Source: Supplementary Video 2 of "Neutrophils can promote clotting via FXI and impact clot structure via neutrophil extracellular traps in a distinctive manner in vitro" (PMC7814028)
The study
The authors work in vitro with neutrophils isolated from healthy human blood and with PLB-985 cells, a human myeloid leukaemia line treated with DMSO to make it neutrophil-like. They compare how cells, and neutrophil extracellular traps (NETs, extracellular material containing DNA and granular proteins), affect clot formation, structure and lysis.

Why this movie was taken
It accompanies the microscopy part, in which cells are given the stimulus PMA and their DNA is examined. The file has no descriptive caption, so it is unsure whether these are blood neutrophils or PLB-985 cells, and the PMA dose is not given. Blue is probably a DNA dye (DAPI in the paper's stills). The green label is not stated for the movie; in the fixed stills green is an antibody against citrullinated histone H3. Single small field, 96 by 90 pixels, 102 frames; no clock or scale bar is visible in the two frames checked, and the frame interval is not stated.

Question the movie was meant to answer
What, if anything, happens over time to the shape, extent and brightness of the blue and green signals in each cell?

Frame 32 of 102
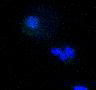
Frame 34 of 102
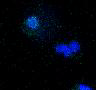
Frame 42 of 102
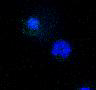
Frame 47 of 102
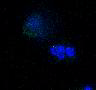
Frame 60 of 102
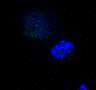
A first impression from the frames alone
The last packed chromatin holds for many frames, then gives way abruptly inside a boundary that already existed. Seen: a small round core keeps a definite edge from about 18 to 42. It is soft and dim by 44 and becomes an even disc by 55 to 60. My notes put the main loss at a single frame step (43), while the middle nucleus stays bright. The DNA does not push the outer limit outward. Known: in PMA-driven NETosis, chromatin mixes with cytoplasm after the envelope fails and before the plasma membrane ruptures. Inference: one lobe may stay sealed while the rest is already dilute, then fail like a switch, so nuclear breakdown could proceed lobe by lobe. Rivals are this lobe leaving focus, a gap between frames, or an encoder keyframe sharpening the step.

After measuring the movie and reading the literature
Last bright DNA clump partly collapses in one frame
In one cell, which from the paper is probably a neutrophil stimulated to release its DNA, the last bright clump of DNA lost over a third of its brightness between two frames and then faded slowly into an even disc, but movement out of focus or a break in the recording could explain the sudden part.

What cannot be tested comes first: there is one dispersing cell, one event, no z-stack, no envelope marker and no frame times. The one available test of a lobe simply opening into the cell went against it: the lost DNA signal did not turn up around the clump.

In this cell the right part of the nucleus fades smoothly over frames 2-20 while haze spreads, and total blue stays at about 47-48k from frame 3 to 42. The remaining left clump does not merely hold. Between about 21 and 42 it brightens by some 40% and narrows. At 43 it loses 38% of its blue in one step, about 12 times ordinary step noise, then fades with a time constant near 14 frames to an almost even disc. The step is about half of the loss. The outer outline stays put. So the step and fixed boundary are confirmed in 1 of 1 dispersing cells; the steady core and complete switch are not. Nor is the step unique: the left part also dropped by a third between frames 1 and 2, for reasons unknown.

What caused the step? Rings around the core gain a net 1.4k against 7.8k lost, and whole-cell blue falls 17.5%, beyond all 65 placebo windows. Signal left the measured plane, or the recording changed. A stage-wide refocus large enough is excluded, because the neighbour's edge stayed sharp. A move of this clump alone is not excluded. A blur reproduces the step, but similar blur also fits later steps, as true spreading would. Background colour jumps in the same frame, second of 101 steps, yet comparable jumps occur at 46, 50 and 63. A few missing frames are not excluded.

The best reading, at about even odds, is ordinary chromatin dispersal with its sudden part sharpened by local focus or recording. Chromatin filling a PMA-stimulated neutrophil before rupture, with lamin B1 tearing at one or several sites, is known (PMC6138659); fusion and swelling of nuclear parts is described from fixed cells (PMC10418979). Lobe-by-lobe timing was not found in passages read, but two key papers could not be opened. The source paper gives no live-imaging method or time course, and Figs 1, 6, S1 and S2 are stills. Video 1 offers no test. What is left as new is one clump's time course, cause undetermined.

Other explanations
1. Switch-like opening of one sealed lobe. FOR: step is local, about 12 times noise, outline fixed, neighbour not dimmed; right part fades smoothly over 2-20 while the left stays level then steps. AGAINST: 48% of the loss is gradual; the lost signal is not found in the rings and whole-cell blue falls; the core was compacting beforehand; the left part also stepped at 1→2. Envelope untested. About 0.15.
2. Local z shift of the clump alone. FOR: signal not conserved; earlier brightening and narrowing could be drift into focus. AGAINST: a 20-frame drift in and a one-frame exit; no sideways move at the step (32.5,23.1 to 32.9,23.1); it never returns; continued smoothing to an even disc. About 0.2.
3. Missing time at 43. FOR: the core step equals about 16 frames of later decay and the ring gain about 5; middle-nucleus shape overlap 0.69 lies in the lowest 10% of one-frame steps. AGAINST: the two estimates disagree; middle-nucleus displacement 2.4 px is ordinary for one frame (71% are as small; 24% at nine frames). A gap of a few frames is not excluded. About 0.1.
4. Encoder refresh or display gain as sole cause. AGAINST: haze and middle nucleus do not fall; luma and chroma of the core fall together. Under 0.05.

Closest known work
Nearest opened: PMC6138659 (passages). Same: live PMA human neutrophils, chromatin expands to the cell membrane and becomes almost uniform; lamin B1 around individual lobuli tears at one or often several sites (fixed cells). Different: in passages read, no late clump that brightens and then drops in one frame.
PMC10418979 (passages): fixed time points, PMA and A23187; parts of the nucleus fuse, then swell to fill the cell; no single-cell lobe timing found.
PMC11384698 (passages): ordered loss of nesprin-1 and LBR; lobes persist late with calpeptin; no lobe-by-lobe timing found.
PMC5423591 (passages): live PMA vs ionomycin; no lobe timing found.
PMC7502743 (opened): ordered NETosis events, reply only.
PMC7132277 and PMC2063942 could not be opened.
LEFT AS NEW: only the time course of one clump in one cell, cause undetermined.

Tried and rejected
Stage-wide refocus of the fitted size (neighbour gradient 55, predicted 18). Display gain (haze and neighbour do not fall). Sideways shift (0.4 px). Simple redistribution within the cell (net ring gain 1.4k of 7.8k lost). Release of missing DNA into the medium: the background rise is sub-level, field-wide and without a gradient from the cell. Background jump as proof of a recording break: 2nd of 101 but with counterparts elsewhere. Blur as proof of defocus: later steps fit similar blur. Repeat in Video 1: no suitable nucleus.

